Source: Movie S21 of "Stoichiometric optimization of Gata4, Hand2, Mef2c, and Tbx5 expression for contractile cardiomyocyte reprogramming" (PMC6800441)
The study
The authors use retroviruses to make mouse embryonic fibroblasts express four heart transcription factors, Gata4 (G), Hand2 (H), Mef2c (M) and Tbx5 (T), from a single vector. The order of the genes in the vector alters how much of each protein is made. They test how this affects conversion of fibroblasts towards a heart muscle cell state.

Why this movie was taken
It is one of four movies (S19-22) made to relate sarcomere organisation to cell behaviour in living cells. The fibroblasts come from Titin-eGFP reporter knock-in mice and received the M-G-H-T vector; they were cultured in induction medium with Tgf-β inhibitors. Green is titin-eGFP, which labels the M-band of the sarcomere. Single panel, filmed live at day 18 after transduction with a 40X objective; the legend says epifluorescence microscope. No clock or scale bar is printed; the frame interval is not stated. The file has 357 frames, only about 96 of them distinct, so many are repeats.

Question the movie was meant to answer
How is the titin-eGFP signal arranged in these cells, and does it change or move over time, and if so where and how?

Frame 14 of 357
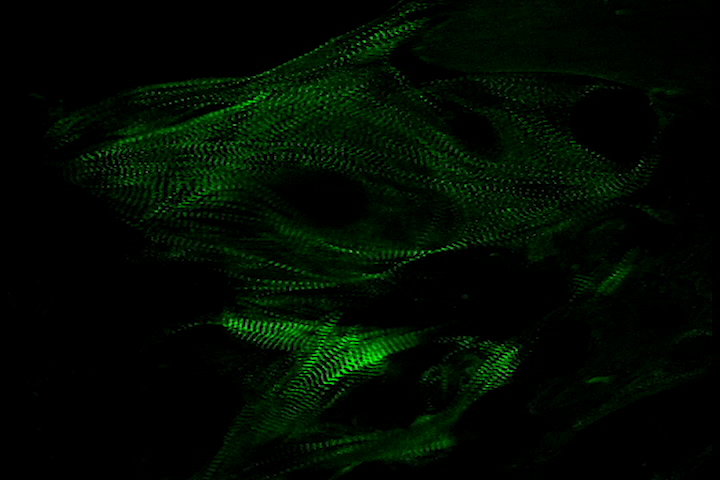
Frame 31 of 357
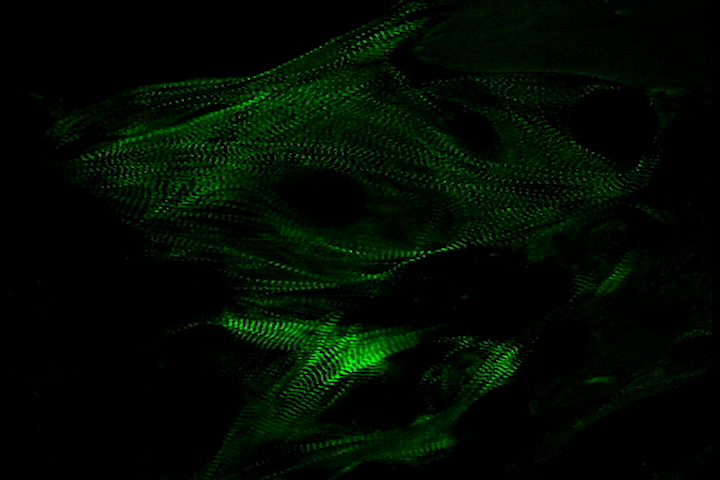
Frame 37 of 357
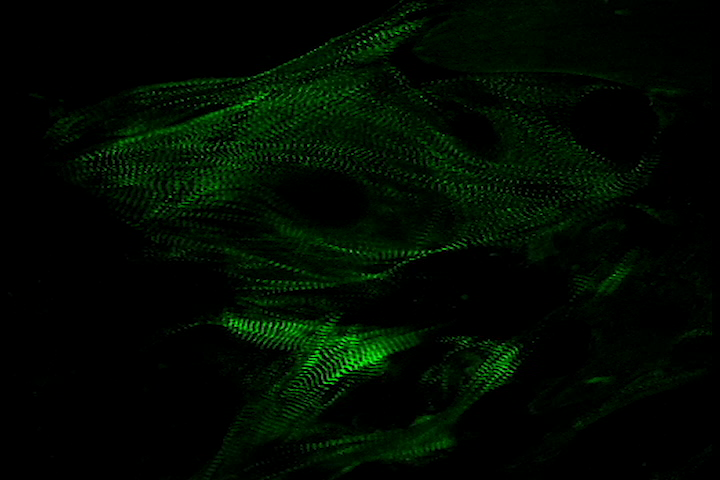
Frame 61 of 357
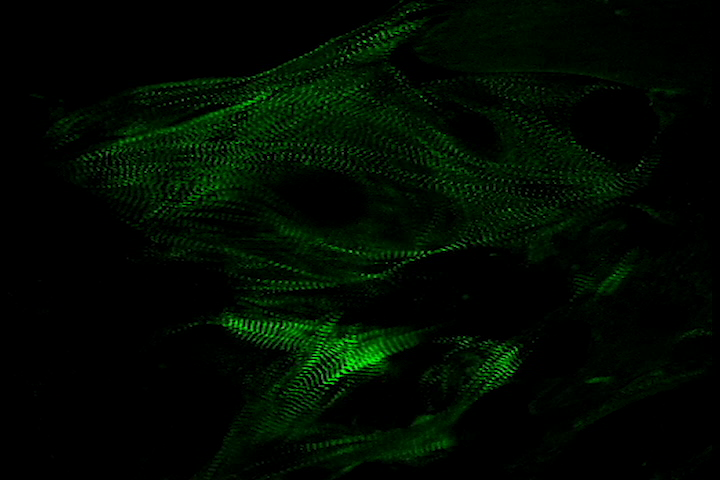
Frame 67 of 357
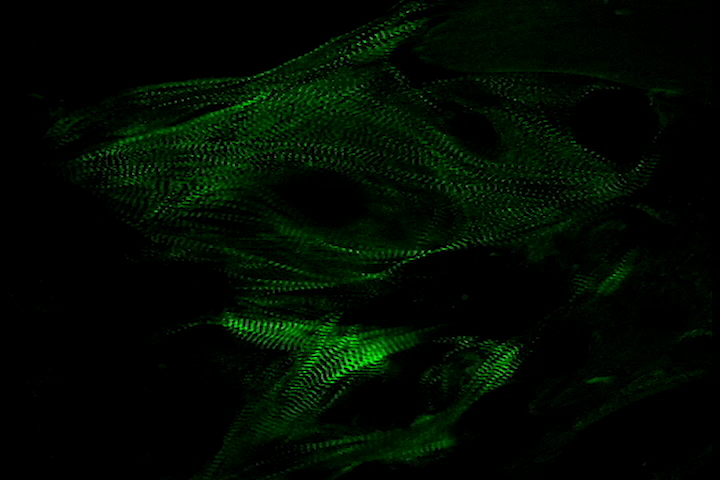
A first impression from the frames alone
Central sarcomeres shorten while flanking sarcomeres stretch in a cell whose ends stay fixed. Seen: M-bands on both sides of a strip converge on the cell's middle and the cell outline holds; the earlier note estimated about 5% shortening centrally and 2-4% lengthening toward the ends. Established: in series, weaker or later-activated sarcomeres are stretched by stronger ones when length is fixed. Inference: reprogrammed cells can have working motors yet appear not to beat in whole-cell scoring, so counts of beating cells could underestimate functional conversion. Why the middle should win is unexplained; it could reflect local calcium, more mature sarcomeres, or stiffer attachment at the ends.

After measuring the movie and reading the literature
Cell's middle shortens while its ends barely move
In one filmed heart-like cell made from a fibroblast, 25 of the 26 strongest twitch strips pulled the internal stripes toward a broad middle zone by a few percent, stretching stripes nearer the ends while the ends hardly moved.

What could not be tested comes first: timing, calcium, stiffness and the path of a single myofibril. The cause is therefore open.

In the large spread cell, titin-eGFP stripes left of the nucleus move right and those to its right move left. In frame 44, a clean frame beside an interlaced one, row 165 shifts by +3.0 and -2.4 px: about 4.7% shortening between, 3-4% lengthening on each flank, under 0.1 px at the ends. Block matching gives similar values; phase unwrapping failed there. A synthetic twitch is recovered and a null warp is not.

Frame 44 is not special. All 30 clean images show thin horizontal bands of motion at changing rows. Bands are 11-12 px tall but much wider, also in S22's diagonal cell. I infer row-by-row scanning slower than the twitch, although the legend says epifluorescence. Scanning chooses which fibres are caught and distorts strain along tilted ones, but should not produce opposite shifts within one row.

In this one cell, 25 of 26 strong bands converge; of 21 with two clear lobes, block matching supports 20 and the ends are nearly still in 20. Weaker bands are less uniform: 22 of 36 converge, making 47 of 62 overall. In S19, made with the other vector, 30 of 30 two-lobed bands converge and block matching agrees in all, but ends are still in only 15. In S20's right cell 36 converge and 13 diverge. S22 gives only three. So mid-cell convergence is common in the cells filmed, while the full pattern of shortening middle, stretched flanks and fixed ends is shown in S21 alone.

The simplest biology is a twitch against ends that hardly move: if total length is fixed, shortening in one segment must stretch another. End adhesion, fibres free over the nucleus, earlier activation or greater force at mid-cell would all fit. Some bands are arched, so a wave leaving the middle is possible, but the fibres arch likewise. Percentages are approximate because shifts approach half the stripe spacing.

That counts of beating cells underestimate conversion is not supported: spontaneously beating cells were selected before filming.

The paper uses these movies as illustration and, in the text, Fig. 3 and supplement read, reports no strain. The nearest result is an eLife study of hiPSC cardiomyocytes in which stiff substrates suppress cell shortening and sarcomeres compete, largely at random. This is the same kind of behaviour in a reprogrammed fibroblast. A fixed middle-versus-ends layout would go further, but one cell and 15 reversed bands leave it unproven.

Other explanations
1. Scan artefact. FOR: motion lies in thin horizontal bands (half-correlation 11-12 px in y, 27-52 px in x in S21, S22, S19, even in S22's diagonal cell), as row-by-row acquisition of a fast twitch gives, despite the legend's 'epifluorescence'. AGAINST: does not give opposite shifts along one row. Sole cause 0.07; distortion of strain values likely.
2. Wave from mid-cell with later ends. FOR: some inverted-V bands (frames 44, 104). AGAINST: fibres arch the same way; no clock or calcium. 0.25, compatible with the main reading.
3. Stripe aliasing. FOR: phase unwrapping one stripe off in about 6 of 15 bands, zig-zags in frames 9 and 39, block-matching conflicts in 1 of 21 strong and 2 of 14 weaker two-lobed bands. AGAINST: 20 of 21 agree; in frame 44 the small shift matches best. Sole cause 0.07.
4. Out-of-plane tilt over the nucleus. FOR: poor matching at x about 330. AGAINST: displacement decays smoothly over about 100 px on the flanks. 0.08.
5. Local calcium or sarcomere maturity: not testable here.

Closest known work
Nearest: PMC13574337 (eLife 2026; opened, passages read): hiPSC cardiomyocytes on 5-85 kPa gels. Same: stiff substrates suppress whole-cell shortening while sarcomeres keep moving, shortening and lengthening in a tug-of-war. Differs: human iPSC cells, Z-disc label, 66 Hz single-sarcomere tracking, heterogeneity largely stochastic; no middle-versus-ends pattern in the passages read. What is left as new: the same kind of behaviour in a reprogrammed mouse fibroblast, with a recurrent mid-cell convergence zone in one cell.
PMC8523047 Sarc-Graph (opened): spatial mapping method for hiPSC-CMs, some on glass; no centre-end statement found.
PMC6485312 SarcTrack (opened): tracks tagged hiPSC-CM sarcomeres; nonlinear contraction.
PMC12900557 (opened): alpha-actinin tension and cell shape; no such strain profile found.
PMC13542557 and PMC9013801 (abstract openings only): neighbour switching; sarcomere-length variability.

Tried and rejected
Frame 44 as a unique event: every source frame holds moving bands. Phase unwrapping: unreliable where coherence drops. Fibre direction by structure tensor: returned the across-fibre direction, so the angle test was dropped and only autocorrelation lengths kept. Local spectral spacing: too scattered. S20 over both cells at a low threshold: 37 convergent, 25 divergent, but rows spanned two cells, so repeated on the right cell. S19 end test: row extents may include neighbouring cells, so its 15 of 30 is a weak negative. One script returned nothing and was split. Beat rate cannot be given.

